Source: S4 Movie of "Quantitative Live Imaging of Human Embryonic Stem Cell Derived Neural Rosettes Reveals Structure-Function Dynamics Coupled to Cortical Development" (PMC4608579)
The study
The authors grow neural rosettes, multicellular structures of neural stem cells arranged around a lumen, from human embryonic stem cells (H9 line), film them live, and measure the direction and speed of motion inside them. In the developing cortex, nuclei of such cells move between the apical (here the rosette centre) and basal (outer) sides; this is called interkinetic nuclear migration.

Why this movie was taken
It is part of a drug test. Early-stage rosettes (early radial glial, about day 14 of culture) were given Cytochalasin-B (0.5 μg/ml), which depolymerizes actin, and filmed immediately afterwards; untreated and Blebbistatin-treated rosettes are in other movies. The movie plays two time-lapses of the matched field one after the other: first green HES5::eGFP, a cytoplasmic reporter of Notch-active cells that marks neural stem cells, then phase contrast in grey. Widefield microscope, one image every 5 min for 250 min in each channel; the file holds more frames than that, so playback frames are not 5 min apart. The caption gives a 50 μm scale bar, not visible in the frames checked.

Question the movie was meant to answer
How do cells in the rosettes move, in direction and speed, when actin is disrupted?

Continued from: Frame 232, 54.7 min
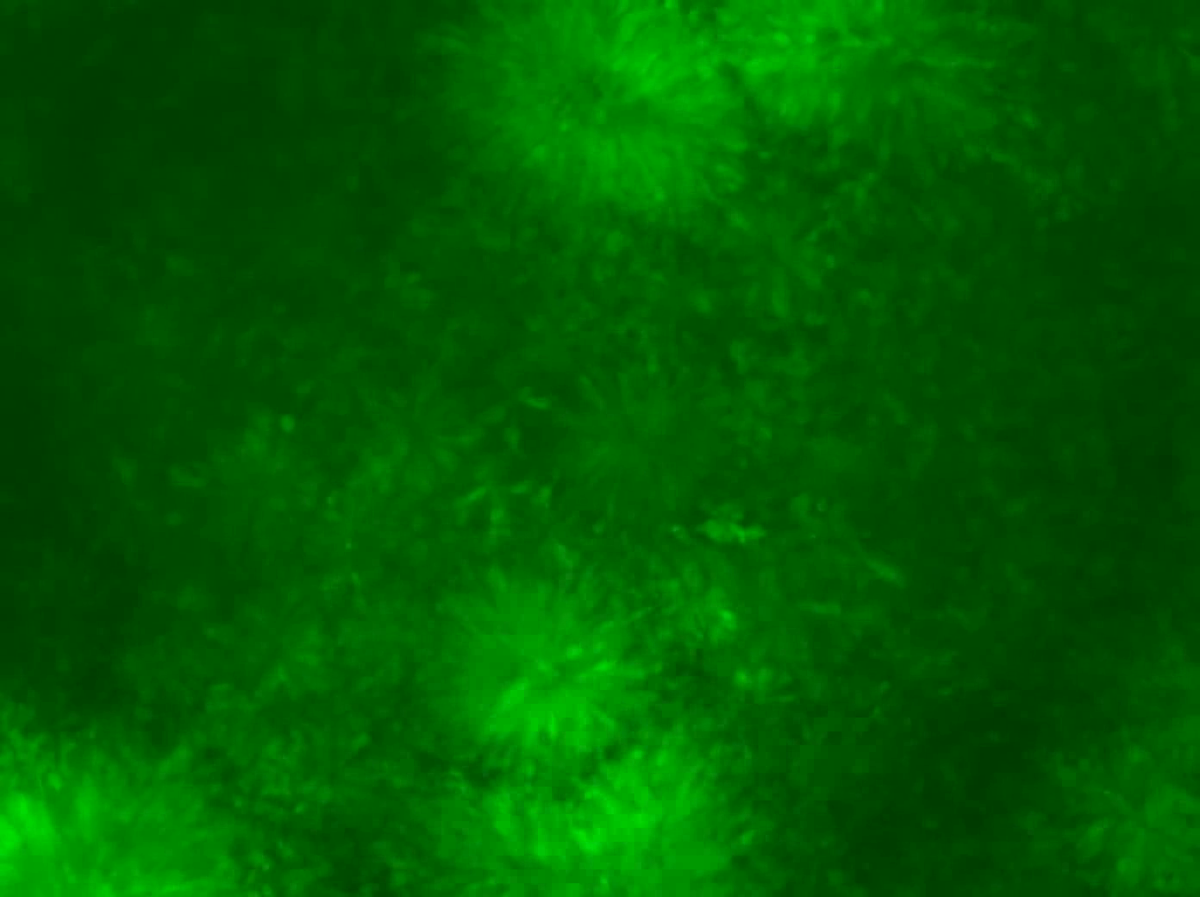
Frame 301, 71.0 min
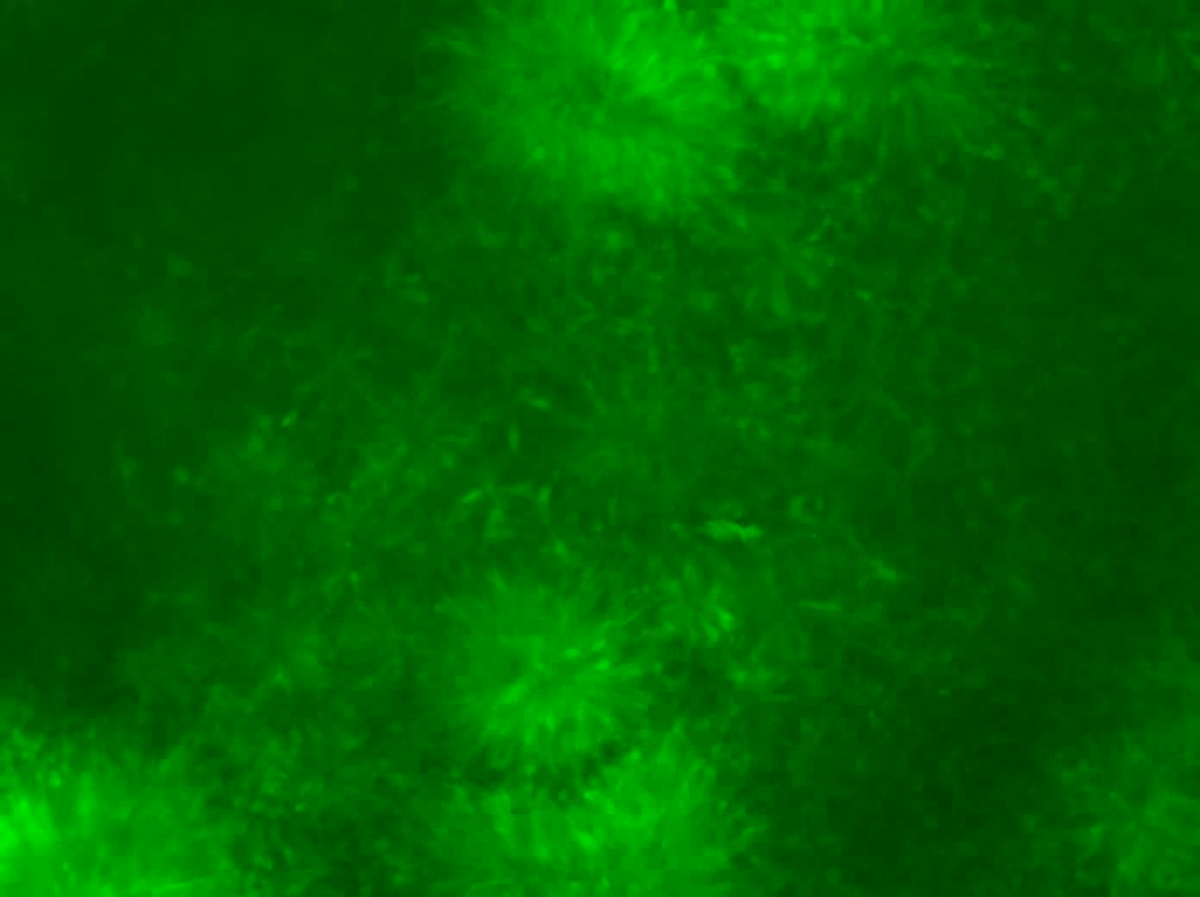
The rosettes stop drawing inward at about two hours in Cytochalasin-B, and the clearest change is now in single cells. In the close-up rosette one long, bright HES5::eGFP spoke shortens from its basal end to an oval by about 65-68 min, its centre staying at the same distance from the apical meeting point. Human neuroepithelial cells withdraw the basal process in this way when they round up for division (PMC5290330), but loss of cortical actin, or overlap and focus, could also shorten the profile. The three compact bodies on the other side of the centre hold their places through about 135 real minutes.

The dark gaps around the rosette stay open without widening, which fits an early response to the drug that has run its course. Outside, the cell that lost its thin process becomes slimmer, and a short upright profile near it is more distinct; both stay in place. These small reshapings suggest that some motility remains, with residual actin and microtubules probably contributing. The synchronous dimming at 65.6 min recovers and is not Notch regulation.

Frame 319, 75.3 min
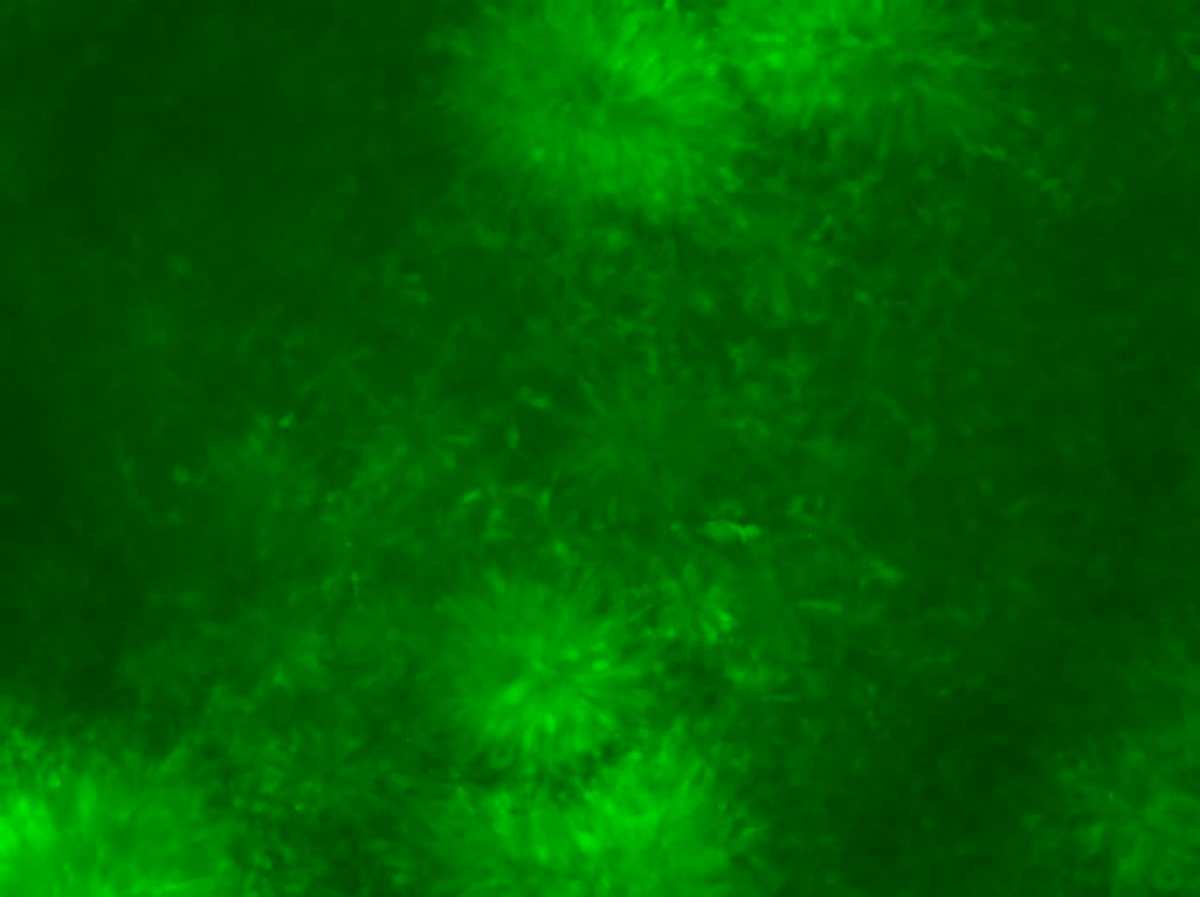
The farther of the compact cell bodies in the close-up rosette may be starting to move apically, at about 140 real minutes in Cytochalasin-B. Between the last two camera images its HES5::eGFP peak steps toward the meeting point by about 4% of the rosette radius, after more than an hour at a steady distance, while the nearer body and the shortened spoke across the centre stay put. One step could still be noise or focus, so I would want it to continue. If it does, apical movement is possible with this degree of actin disruption.

Spokes still meet at the same point, so the apical-basal axis is intact. Outside, the short upright profile persists and the cell that lost its process is little changed.

The brighter cells beside this rosette fan out around a small dim centre of their own, so they probably form a small rosette, not a loose cluster. Faint spokes in the weakly labelled area also reappear, supporting a rosette there with low reporter or out of focus.

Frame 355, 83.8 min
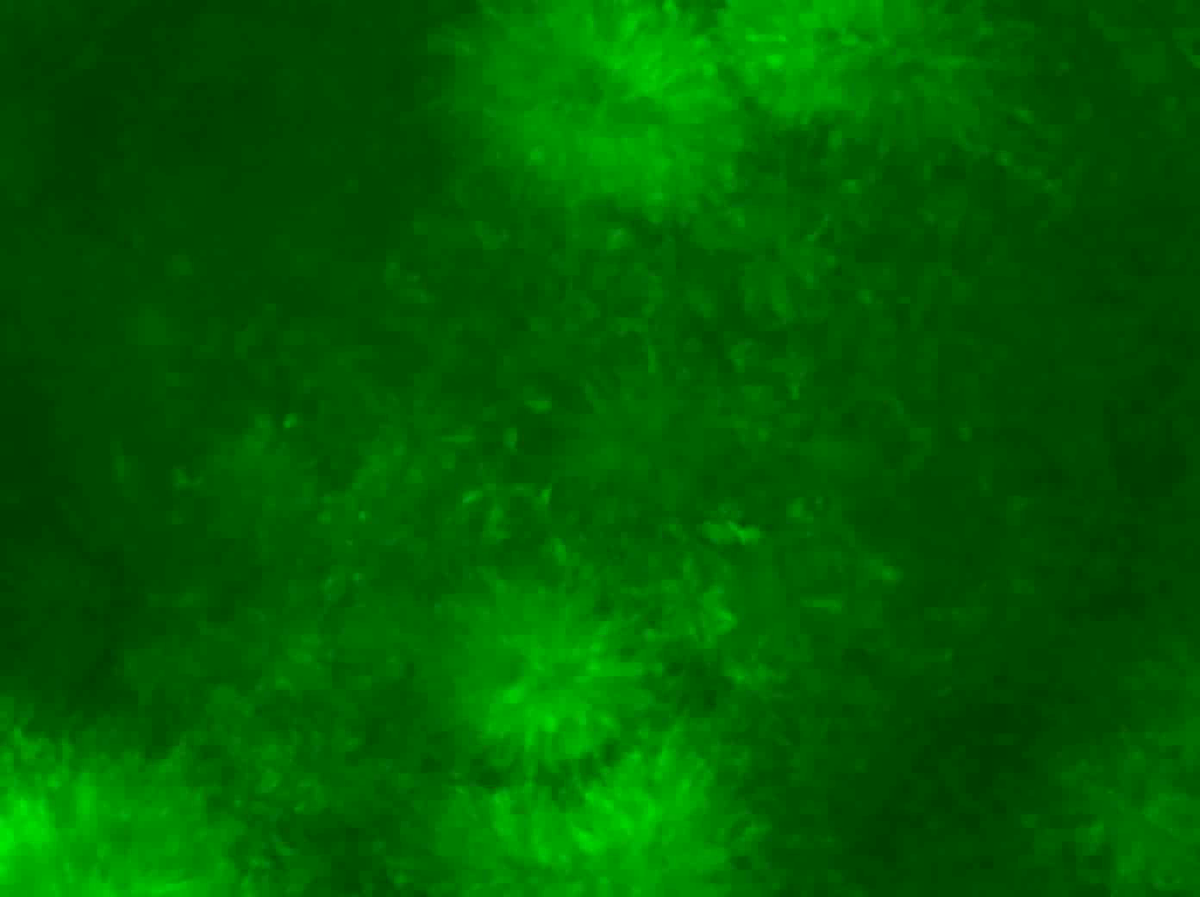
Two cell bodies beside the centre of the close-up rosette change course, by about 160 real minutes in Cytochalasin-B. The body nearest the centre, compact and bright for over an hour, fades within about 10-15 min from 75.4 min and leaves only a faint profile slightly farther out. Meanwhile the farther body keeps moving toward the meeting point, about a tenth of the rosette radius since it set off. The pair fits interkinetic behaviour: one cell leaving the apical side or spreading after division as another arrives. I see no daughter pair, and sinking out of focus would also make a body fade, so division is only a guess. The directed approach is better supported, because it continues over several camera images while neighbouring spokes stay fixed.

The shortened spoke on the opposite side keeps its place, and spokes still converge on the same point. Outside, the small neighbouring rosette persists, and the cell that lost its process has not rounded. Its cells merge at 81.0 min only through compression, and their separate outlines return by 82.4 min, so adhesion there has not visibly failed.

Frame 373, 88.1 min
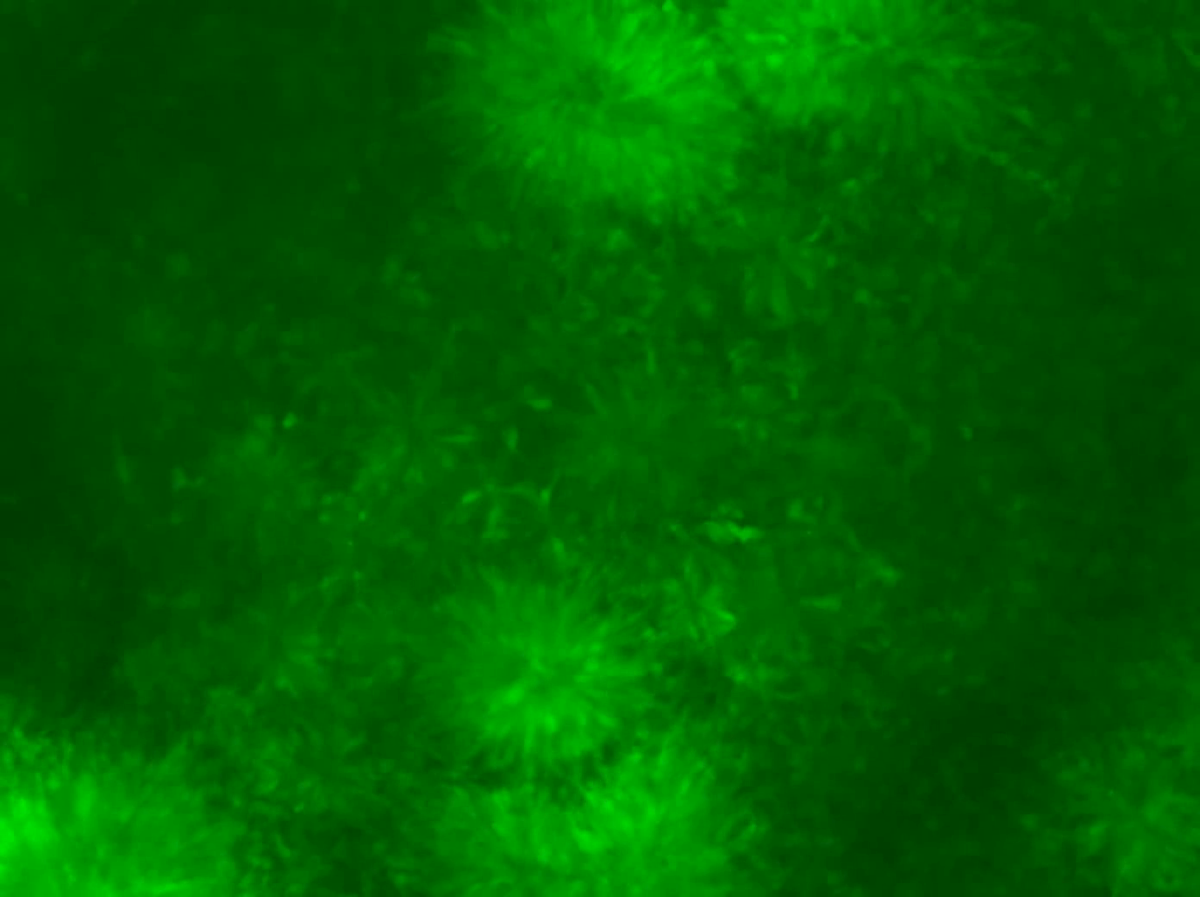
The rosettes keep their apical-basal architecture to about 165 real minutes in Cytochalasin-B, with little change over this single camera interval. In the close-up rosette, the cell body that has been approaching the centre holds its new, closer position, the shortened HES5::eGFP spoke on the opposite side keeps its place, and the other spokes still meet at the same point. Fine spokes toward the outer edge become distinct by about 86 min as compression clears, so most cells still have long, basally directed extensions. The large, bright rosette on the far side of the weakly labelled area likewise shows slender cells arranged around a small dim centre, so apical-basal order persists in more than one rosette. Residual actin, cell contacts and microtubules probably maintain it.

Outside, the short upright profile stays put. The cell that lost its process looks smoother in the sharper views, so part of its earlier lumpiness was probably compression.

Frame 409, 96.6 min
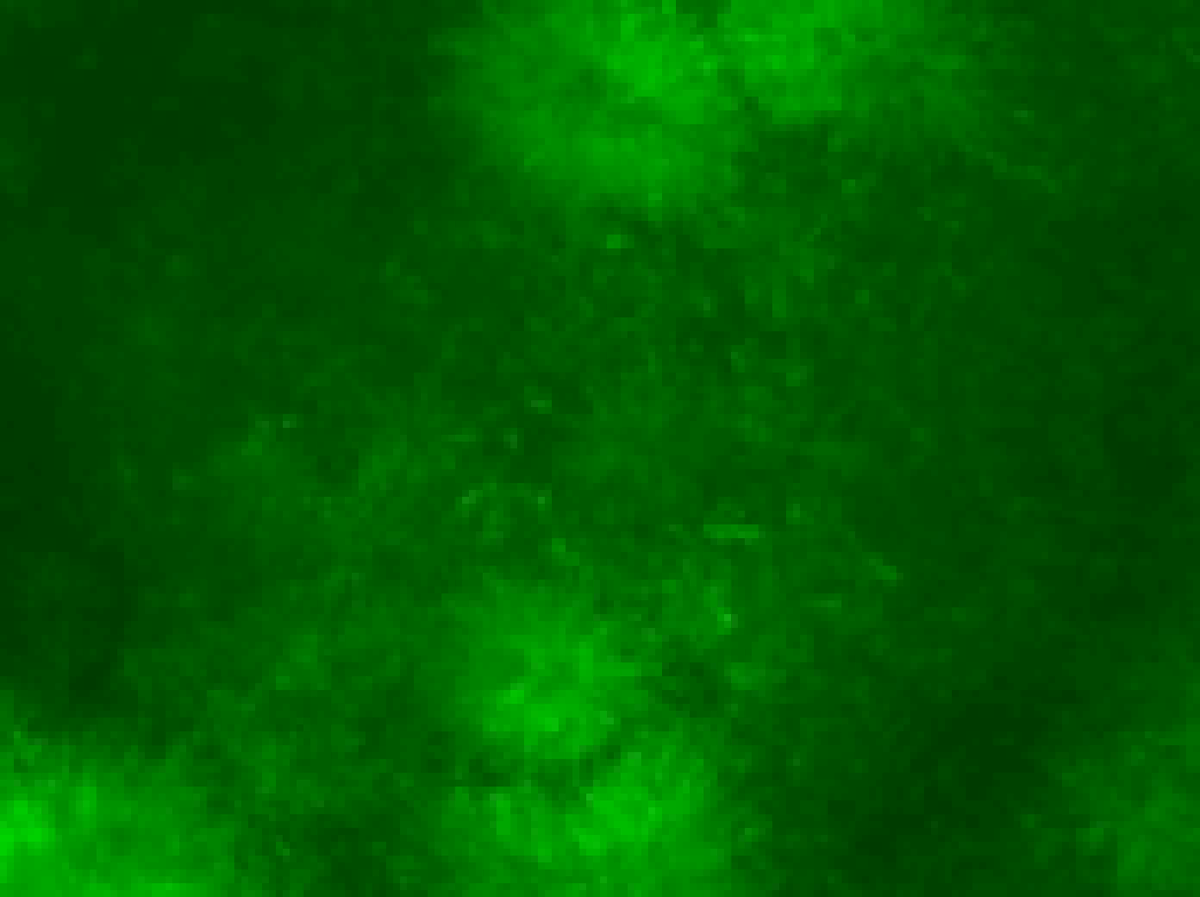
Cell bodies continue to gather at the apical side of the close-up rosette as it passes three hours in Cytochalasin-B. Two compact HES5::eGFP bodies on one side of the centre both end closer to it, one by roughly a tenth of the rosette radius within about 20 real minutes, and by about 94 min they can hardly be told apart from a single tall profile. The shortened spoke across the centre stays where it is. Movement toward the apex at this pace, with the spokes around it still, is what interkinetic migration would give, so some apical movement seems to survive partial loss of actin; microtubule motors could supply it. Two overlapping bodies drifting in depth could also merge like this.

Between rosettes, the short upright profile and a fine arched process keep their shapes, so these extensions do not depend on rapid actin growth over minutes. HES5::eGFP dims everywhere at 95.2 min while the spokes remain, again not a Notch response. The spokes lost at 96.6 min are a compression effect, not disassembly.

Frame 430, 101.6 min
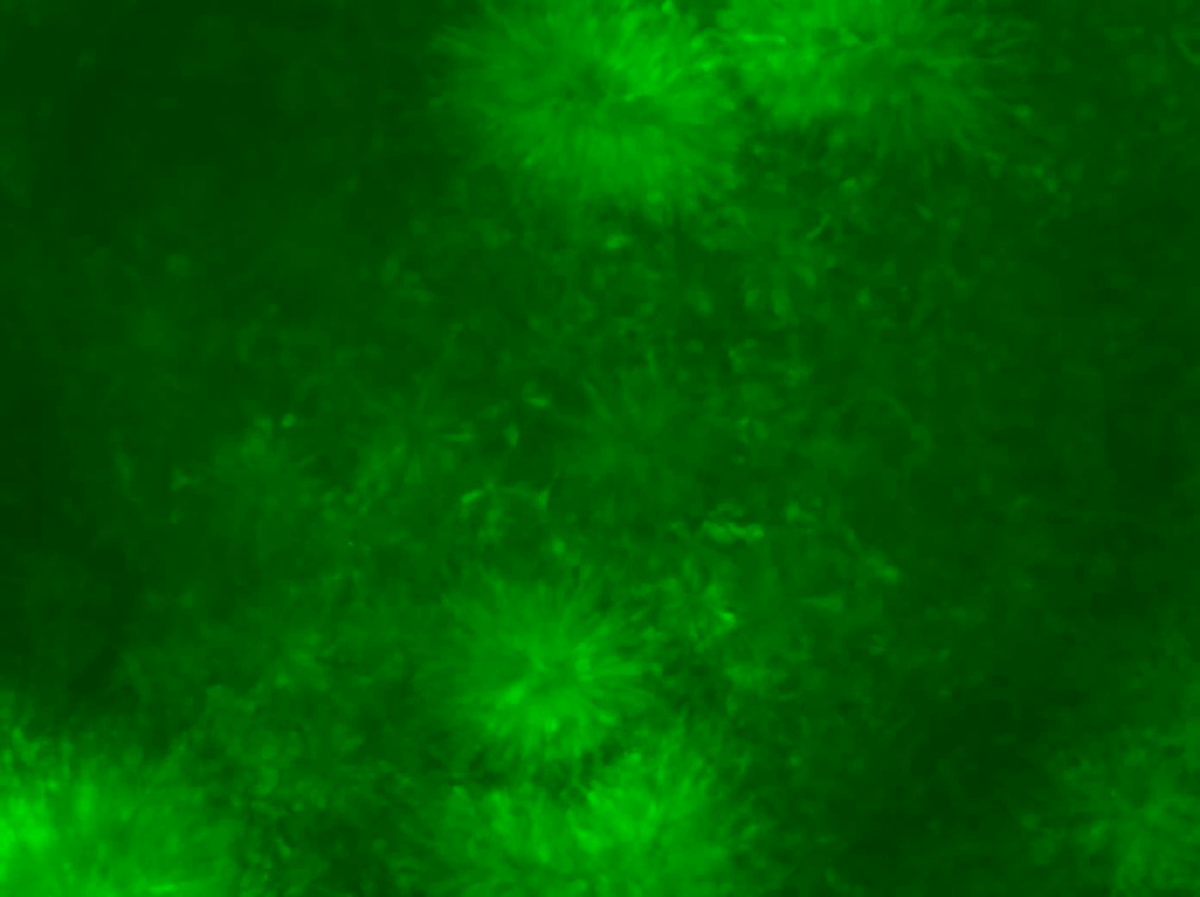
The neural stem cells hold their apical-basal arrangement at about 195 real minutes in Cytochalasin-B, and the cell bodies that gathered beside the centre now stay there. The spokes of the close-up rosette reappear by 97.5 min with the same meeting point and outline, confirming that their loss at 96.6 min was compression. From about 99 min fine basal extensions are distinct around much of its edge, so most cells have not shortened toward the lumen as they might if apical attachments held but elongation failed. The tall merged HES5::eGFP profile on one side of the centre and the shortened spoke on the other keep their distances over these two camera intervals.

Between rosettes, the arched process and the short upright profile also keep their places, and the outlying cell near the rosette still lacks the process it lost.

In the weakly labelled area, faint HES5::eGFP spokes fan from a shared centre and look fairly crisp from 99.9 min. That favours a rosette with low reporter, perhaps with less Notch activity, over one simply out of focus.

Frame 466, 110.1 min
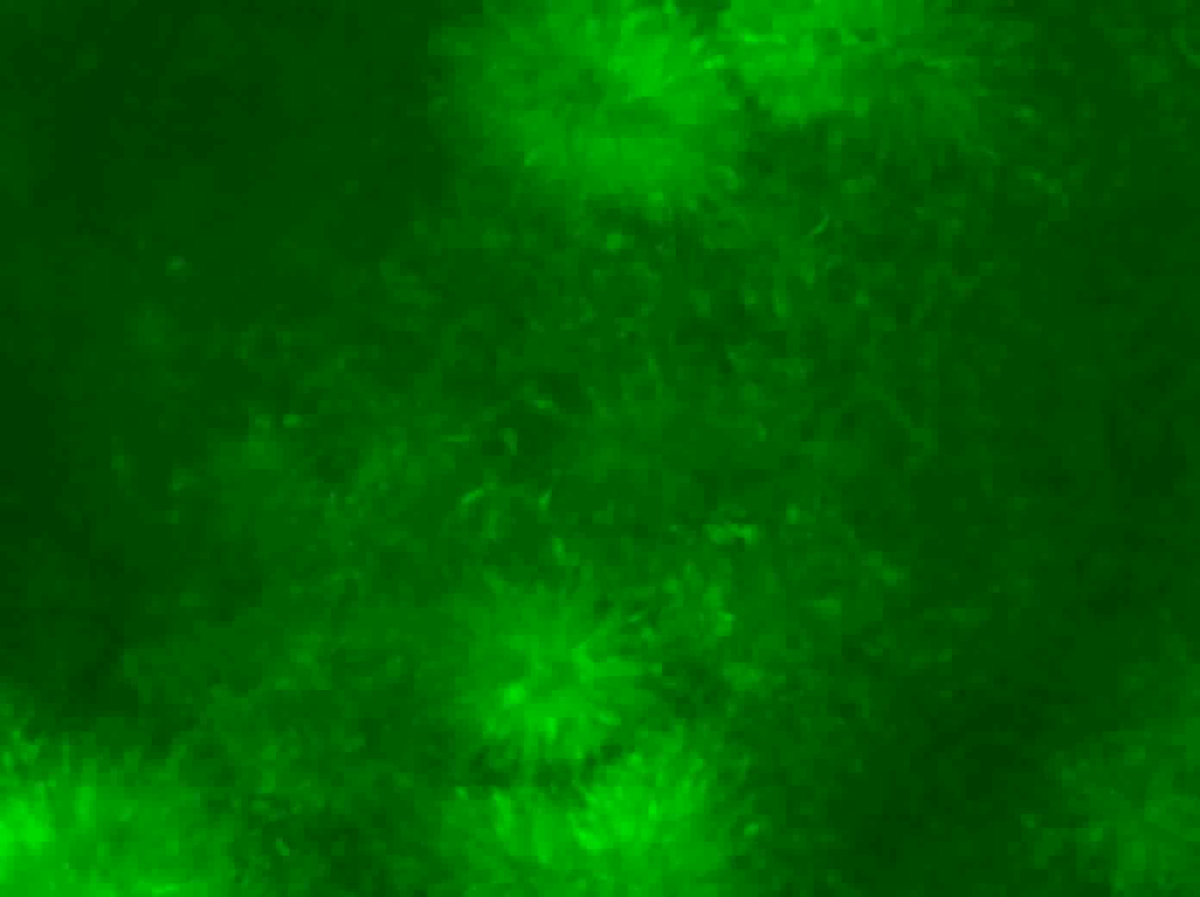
The shortened cell across the centre of the close-up rosette rounds up, at about 200-210 real minutes in Cytochalasin-B. Its HES5::eGFP profile changes from an oval to an almost circular, brighter body by 109-110 min without moving nearer the apical meeting point. Coming after the loss of its basal length, this sequence resembles a neuroepithelial cell rounding for mitosis on the apical side (PMC5290330). An untreated rosette in the same study also forms a bright round body from a spoke, so rounding need not be a drug effect. Compression removes fine detail at 105.8-107.2 min, but the rounder shape is still there once detail returns. I see no division.

Spokes elsewhere still converge on the same point and reach the same outer edge. The small rosette beside it shows a sharp radial array at 103.0-104.4 min, so apical order also persists in a much smaller group of cells. The arched process between rosettes is visible again at 108.7 min, so it has not retracted.

